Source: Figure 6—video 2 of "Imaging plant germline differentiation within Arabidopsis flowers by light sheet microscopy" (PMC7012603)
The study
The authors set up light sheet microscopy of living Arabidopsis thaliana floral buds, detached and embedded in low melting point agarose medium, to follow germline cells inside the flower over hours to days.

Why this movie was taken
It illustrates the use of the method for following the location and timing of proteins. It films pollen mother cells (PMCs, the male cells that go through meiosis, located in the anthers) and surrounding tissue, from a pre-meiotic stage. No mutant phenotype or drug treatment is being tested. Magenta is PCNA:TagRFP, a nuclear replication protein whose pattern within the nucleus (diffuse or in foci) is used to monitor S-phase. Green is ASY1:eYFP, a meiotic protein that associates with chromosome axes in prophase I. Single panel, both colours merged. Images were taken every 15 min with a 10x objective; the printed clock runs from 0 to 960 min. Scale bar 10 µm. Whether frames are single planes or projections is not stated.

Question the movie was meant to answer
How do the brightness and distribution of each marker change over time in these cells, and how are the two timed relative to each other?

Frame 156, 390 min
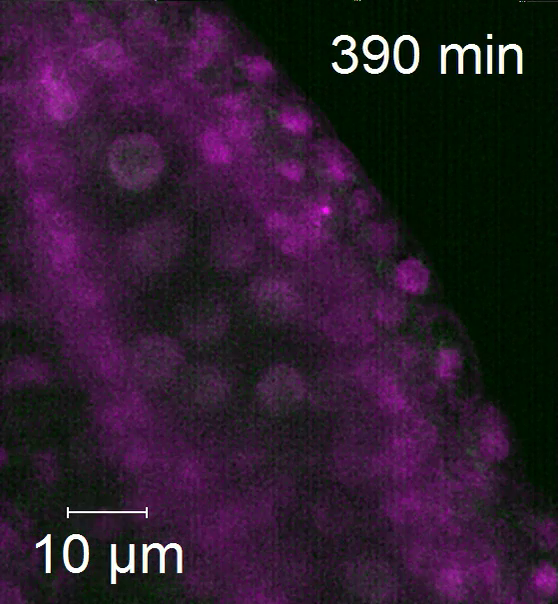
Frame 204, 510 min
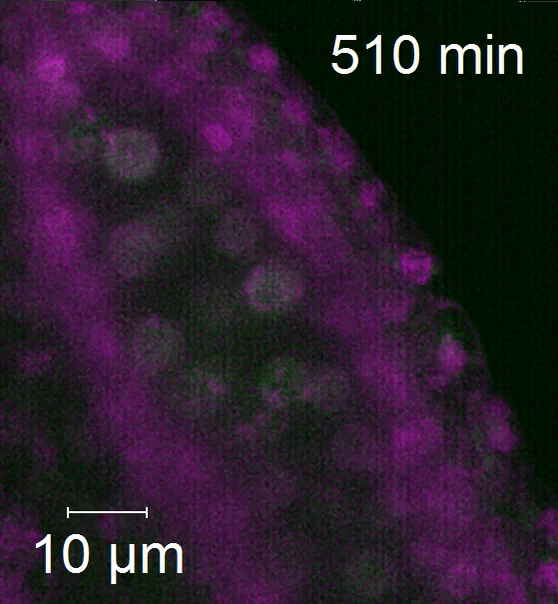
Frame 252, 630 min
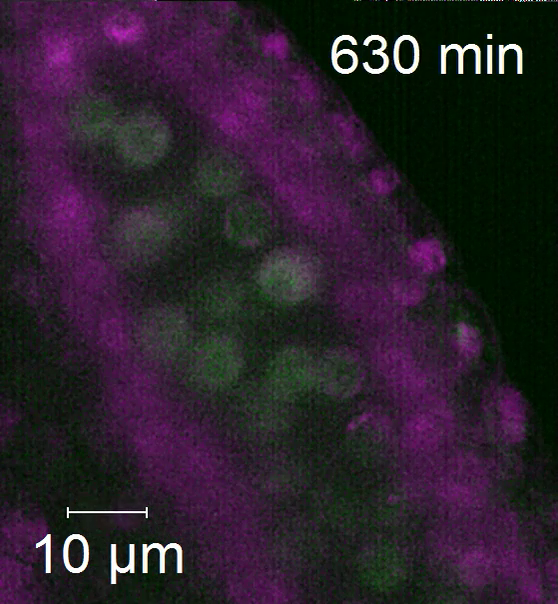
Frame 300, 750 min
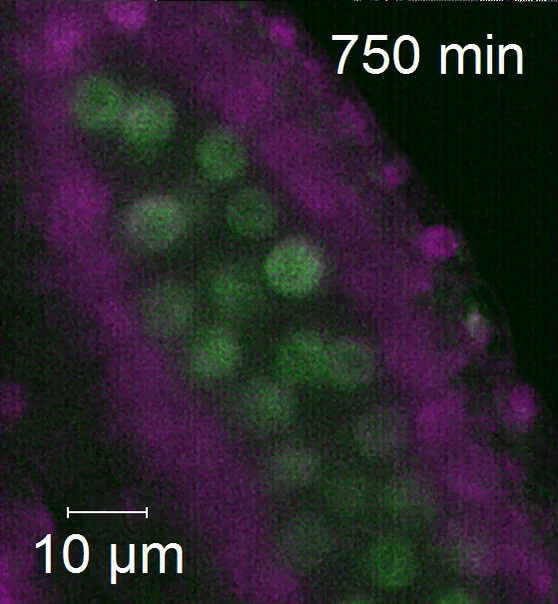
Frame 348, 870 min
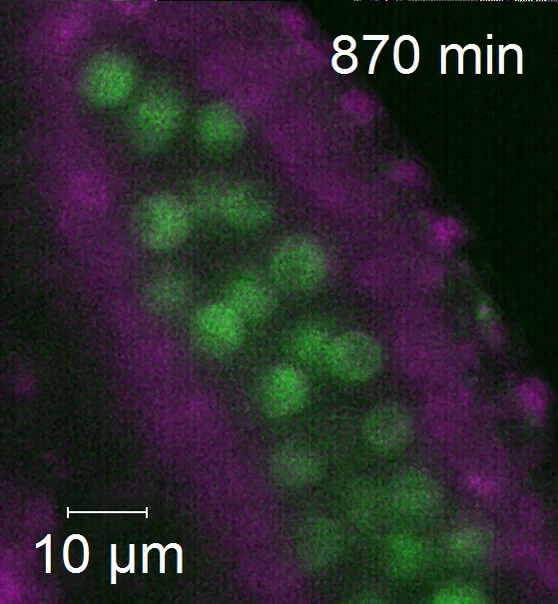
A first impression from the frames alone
PMCs of one lobe go through the late-replication PCNA pattern hours apart. Seen: compact PCNA foci appear in the uppermost PMC at about 450-495 min, in lower and mid-column cells at about 480-555 min, in the second uppermost and an outer-wall cell at about 540-600 min, and in the last cells up to about 735 min. Each cell shows foci for roughly an hour. Known: PMCs of a lobe are usually described as developing nearly synchronously. Inference: synchrony may be imposed after S-phase, for example during G2 or prophase I, rather than at S-phase entry. Focus changes could hide foci in some cells and exaggerate the stagger.

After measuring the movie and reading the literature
Some pollen mother cells replicate DNA hours apart
In one living Arabidopsis anther lobe, 8 of 12 tracked pollen mother cells showed the late DNA-replication pattern at a shared time, but 4 did so clearly earlier or later, with almost four hours between first and last.

First, what is missing: no cell was followed from S-phase to metaphase, so the reader's idea that synchrony is imposed after S-phase is not tested here.

The stagger itself is there. I followed 12 pollen mother cells (PMCs), each later ASY1-positive. Each showed a bout of PCNA foci, median 75 min, close to the paper's 90 min. At 540 min 8 of 12 have foci together. The other four stand apart: one early (midpoint 457 min) and three late (640-690 min), a range of 233 min. So most of this lobe is within about an hour, with clear outliers. Two neighbours about 5.5 µm apart in projection differ by 173 min. I found no spatial order, with little power.

Could depth hide foci? The images are projections of several, not all, layers. Late cells I and K are in view, with a nucleolar ring and diffuse PCNA, while others carry foci. In the separate ASY1 channel, cells with earlier foci are brighter at 435-465 min (rho -0.77; -0.85 after a crude correction for red contrast). Against this, time to a fixed ASY1 level gave weaker, threshold-dependent correlations (0.31-0.66), and ASY1 at a cell's own focus midpoint varies. The focus score is also imperfect: cell Q stays below threshold and A, E and J cross it once outside their bouts. Windows therefore rest on the eye as well.

In the paper's other PCNA movie, 1 of 3 PMCs has foci about 165 min before the other two. The lower cell is weak, and the upper one has an unexplained second rise. Figure 6B shows two speckled PMCs beside diffuse ones; the text passages I read do not mention it.

Later, in another lobe and line, anaphase I passes through about 12 PMCs in roughly 9 min (paper about 4 min). That is compatible with tightening during prophase, but also with a mainly synchronous locule that has a few outliers. Staggered entry, variable replication speed and stress from long imaging of detached buds all remain open. No mechanism was tested.

The nearest paper opened states the opposite: all or none of the meiocytes in an Arabidopsis anther chamber labelled with EdU. A wheat study only suggests mixed S-phase stages, and tobacco work proposes cell channels for synchrony. New here is the per-cell timing in these two movies. Ten searches found no such measurement, though older literature is poorly covered.

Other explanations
1. Focus or section depth makes the stagger. For: D is blurred before 500 min, A fades after 800, projections are partial. Against: diffuse in-view cells beside focal ones, ASY1 order. About 10% for the outliers.
2. Imaging or detachment stress delays some cells. For: an all-or-none EdU label per anther chamber in cut inflorescences (Stronghill 2014). Against: little; the ASY1 order exists at 435 min, but imaging had already run for 7 h. Not excluded; 20-25% as a contributor.
3. S-phase entry is synchronous and only its rate or end varies. Early dots are not resolved, so cannot be separated; about 30%.
4. PMCs are mainly synchronous and the 4 outliers are rare laggards or early cells, so that no later synchronising step is needed; laggards could persist. Fits 8 of 12 sharing one time; about 35%.
5. Focal cells are tapetum or wall. Against: all 12 later accumulate ASY1. Less than 3% for the set.
6. Foci are repair foci or aggregates. Against: usually one bout of 60-105 min, and the paper reads the same speckles as late S. The possible second rise in the upper cell of video 1 counts for it. About 5%.
7. The ASY1 correlation is only depth. Partly controlled, not excluded.

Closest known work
Nearest: PMC4203904 (Stronghill 2014, opened). Same organism and phase, opposite claim: none or all meiotic cells of an anther chamber carry EdU, and they are called synchronised from premeiotic S-phase onward. A 2 h pulse may not resolve stagger inside a longer S-phase. Left as new: per-cell timing in live lobes, with 4 of 12 and 1 of 3 PMCs outside the main group.
PMC7012603 (source, opened): same data, one cell followed, later synchrony.
PMC6559805 (Prusicki 2019, opened): live landmarks; S-phase not determined; mentions asynchrony in late meiosis.
PMC7928317 (wheat, opened): names PMCs at different stages of S-phase as one possible reason for mixed BrdU stages; not measured.
PMC8138938 (tobacco, opened): suggests cytomictic channels serve synchronous division; no S-phase timing.
PMC6979054 (review, opened): nothing on this in the passages searched.
From memory, untested: older lily and cereal work on loose premeiotic timing that tightens in prophase.

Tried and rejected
Re-synchronisation by lateral nucleolus in video 1: the upper cell's nucleolus is lateral at about 570-600 min, about 3.8 h after its foci; the centre cell has a possible notch at 525-600 min, at least 5.8 h after its own. Centre nucleolus is out of plane from about 210 min, so no timing is claimed; the same test in video 2 was unreadable.
Spatial gradient or clustering: none found, little power at n 12.
Time to a fixed ASY1 level: depends on the threshold (rho 0.31, 0.45, 0.66); ASY1 at own focus midpoint ranges 38-58, so no fixed ASY1 level at late S.
Automatic focus calling: rejected as sole detector, since it misses Q and crosses threshold outside visible bouts.
My first draft called all cells 'hours apart' and said ASY1 was brighter 'hours before' foci; the counts do not carry either, and both were removed.

